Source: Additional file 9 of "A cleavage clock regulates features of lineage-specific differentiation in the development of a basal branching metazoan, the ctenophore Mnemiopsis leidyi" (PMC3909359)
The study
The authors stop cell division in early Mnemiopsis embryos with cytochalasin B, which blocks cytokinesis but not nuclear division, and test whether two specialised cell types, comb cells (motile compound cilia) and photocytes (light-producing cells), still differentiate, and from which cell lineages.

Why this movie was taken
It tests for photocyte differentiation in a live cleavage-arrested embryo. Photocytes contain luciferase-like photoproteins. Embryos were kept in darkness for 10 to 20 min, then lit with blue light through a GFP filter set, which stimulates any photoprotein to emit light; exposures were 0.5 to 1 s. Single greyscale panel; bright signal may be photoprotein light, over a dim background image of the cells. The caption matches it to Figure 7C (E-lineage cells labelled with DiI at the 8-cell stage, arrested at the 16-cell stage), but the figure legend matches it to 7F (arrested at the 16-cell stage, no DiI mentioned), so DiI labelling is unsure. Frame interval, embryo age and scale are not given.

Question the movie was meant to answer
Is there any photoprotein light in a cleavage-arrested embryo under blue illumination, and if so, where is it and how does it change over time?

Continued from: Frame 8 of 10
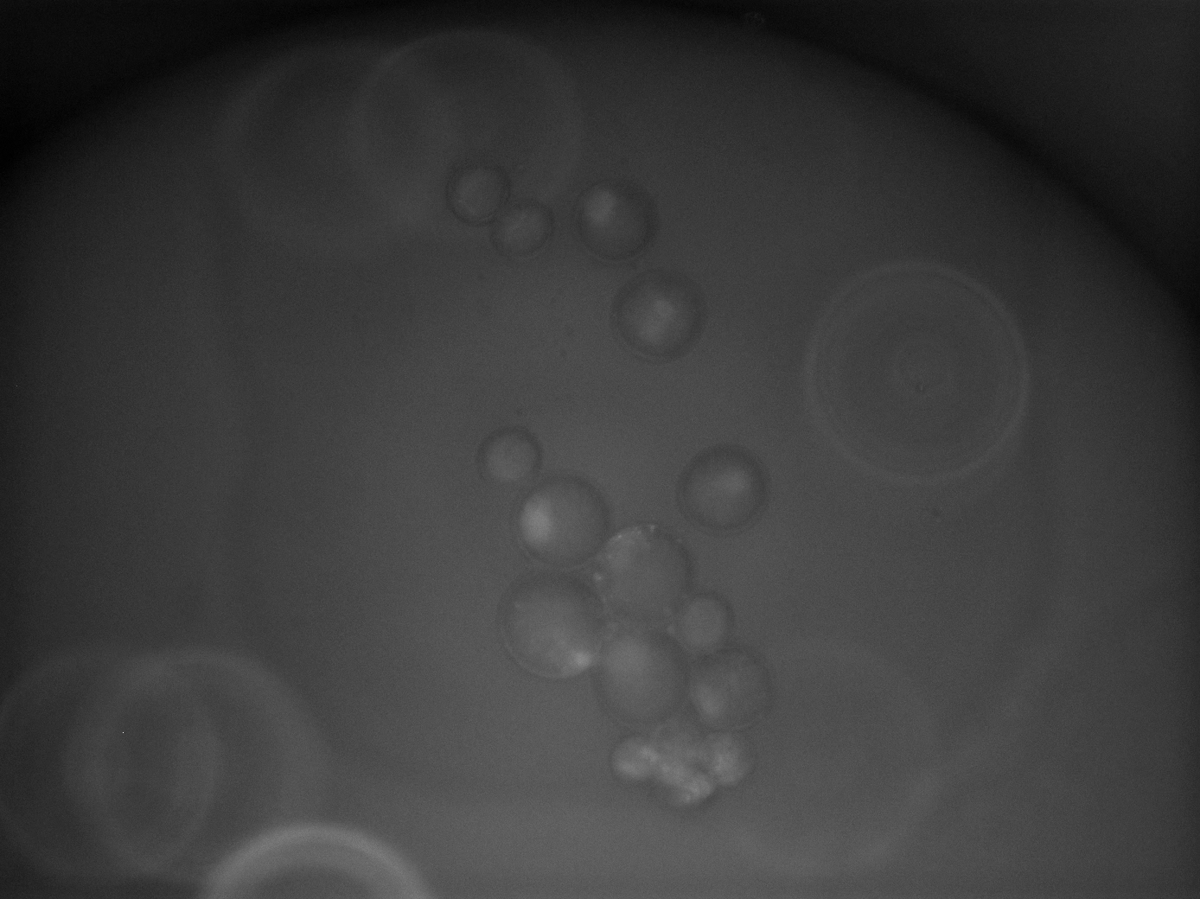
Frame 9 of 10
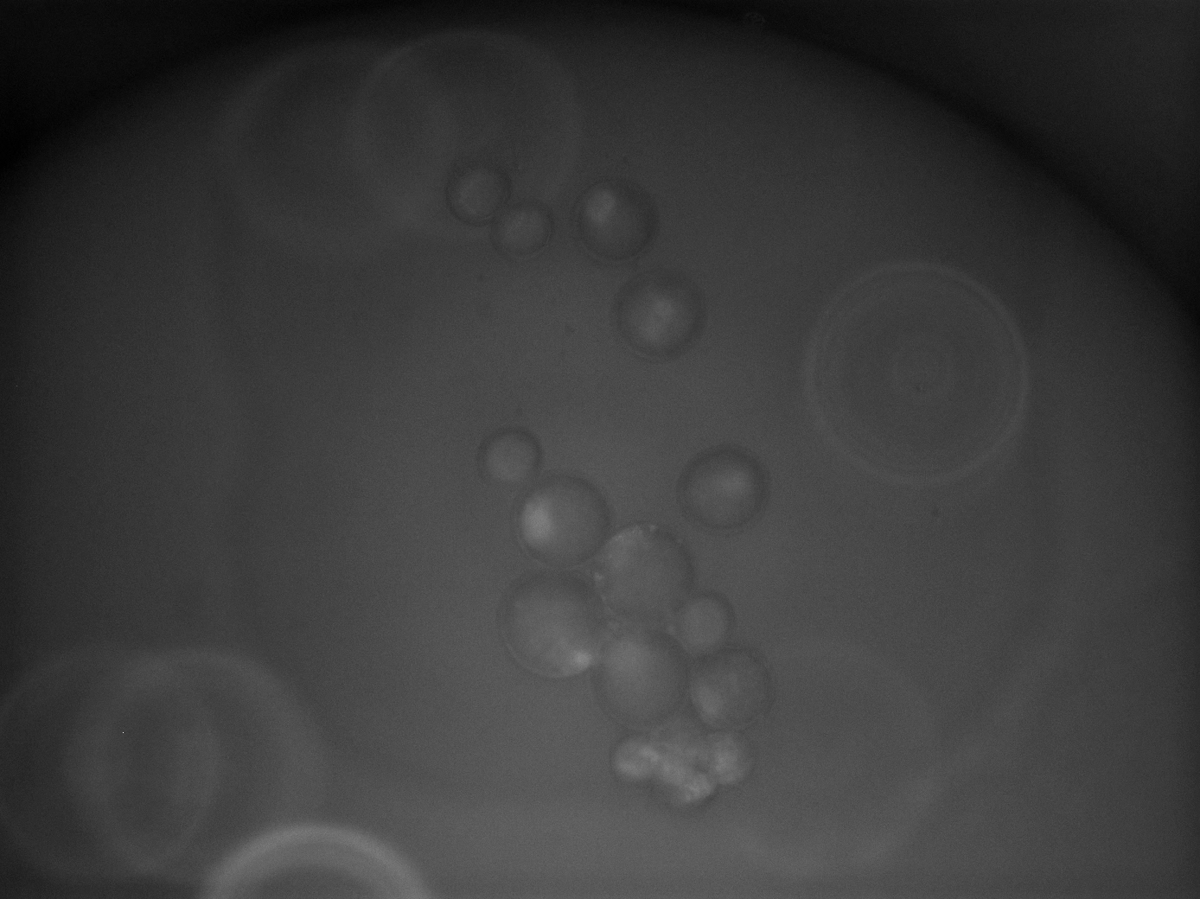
The light of the speckled macromeres has almost ended: a few faint specks remain along the rim of one, while the main spot in its neighbour and the diffuse patch in the adjacent unspeckled cell persist. The steps are now small because little exhaustible signal is left. No other blastomere has brightened or taken up the punctate pattern.

That restriction to two cells bears on the source. Ordinary autofluorescent granules inherited from the egg would probably appear in many blastomeres, so a source confined to certain cells, such as applied DiI or a lineage-restricted photoprotein, looks somewhat more likely. DiI would mark E-lineage cells, whereas photoprotein would be expected in M-lineage cells, but size and position do not identify lineage in this loosened embryo. The near-complete loss of the rim puncta fits either photoprotein exhaustion or dye bleaching, with the untreated control's similar decline favouring the first.

The cells stay round and undivided, and the clump is essentially unchanged.

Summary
Cytochalasin B has held this *Mnemiopsis* embryo near the 16-cell stage: cells cannot furrow, though inherited maternal factors could still drive differentiation. Eight large and four small separate cells, plus a clump, fit eight macromeres with some micromeres missing or damaged. None divides.

No time scale is given, so times are frame numbers. Two neighbouring large cells are brightest in frame 1, with puncta around the rim in one and clustered to one side in the other. A typical punctum falls to about 70% by frame 2, just over half by frame 3, a third by frame 5 and under a fifth by frame 9. The puncta fade in place. The medium loses only about 12% over the movie and most diffuse patches keep nearly all their contrast, so general dimming cannot explain the loss. The rim puncta head to zero; the main cluster spot levels off at a little under half.

Photoproteins emit once per charge, and light inactivates those of ctenophores (PMC3570280, PMC11595719), so a dark-adapted store would start bright and run down. The paper's untreated control does this too: its compact clusters are brightest in the first frame and fade. Bleaching of dye would look similar.

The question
Probably yes. Two adjacent macromeres contain a signal that behaves like photoprotein light: punctate, strongest in frame 1, halved by about frame 3 and almost gone by frames 9 and 10, apart from one spot. No new source appears in any other cell. The selective loss, the match in pattern and course with the control, and the weak excitation of DiI by blue light favour photoprotein that was already emitting at the first exposure. The movie cannot prove it, because it shows no dark baseline or recovery, and bleaching of DiI or a granule pigment remains possible. Cell lineage is also unidentified, so the movie alone cannot assign any light to E or M descendants.

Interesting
1. The fading signal sits in discrete spots, mostly near the cell edge. If it is photoprotein, an undivided cell may package it in vesicles or cortical domains; if DiI, the spots are membrane or endocytic vesicles, although DiI fills whole cells in the paper's labelled embryo. The pattern is clear, its identity uncertain. Photoprotein antibody or in situ staining, with a separate DiI channel, would test this.

2. Only two of about eight macromeres carry puncta, and no separate small cell does. DiI given to E cells at the 8-cell stage should also reach their micromeres, so this weakly favours photoprotein, but micromeres may be lost. If these are M cells, two of the expected four may have failed to differentiate or to charge. Lineage tracing with a photostable far-red dye, and repeated dark–light cycles, would separate these options.

3. The two lit cells decay differently. One loses a nearly constant fraction each frame, like a single exhaustible store, while the other keeps a stable remnant at its main spot. The remnant may be a second material, such as the yolk or polarised cytoplasm that could also explain the steady off-centre patches in unspeckled macromeres. I am sure of the difference, not of its cause. Spectral imaging and nuclear and yolk stains would test it.

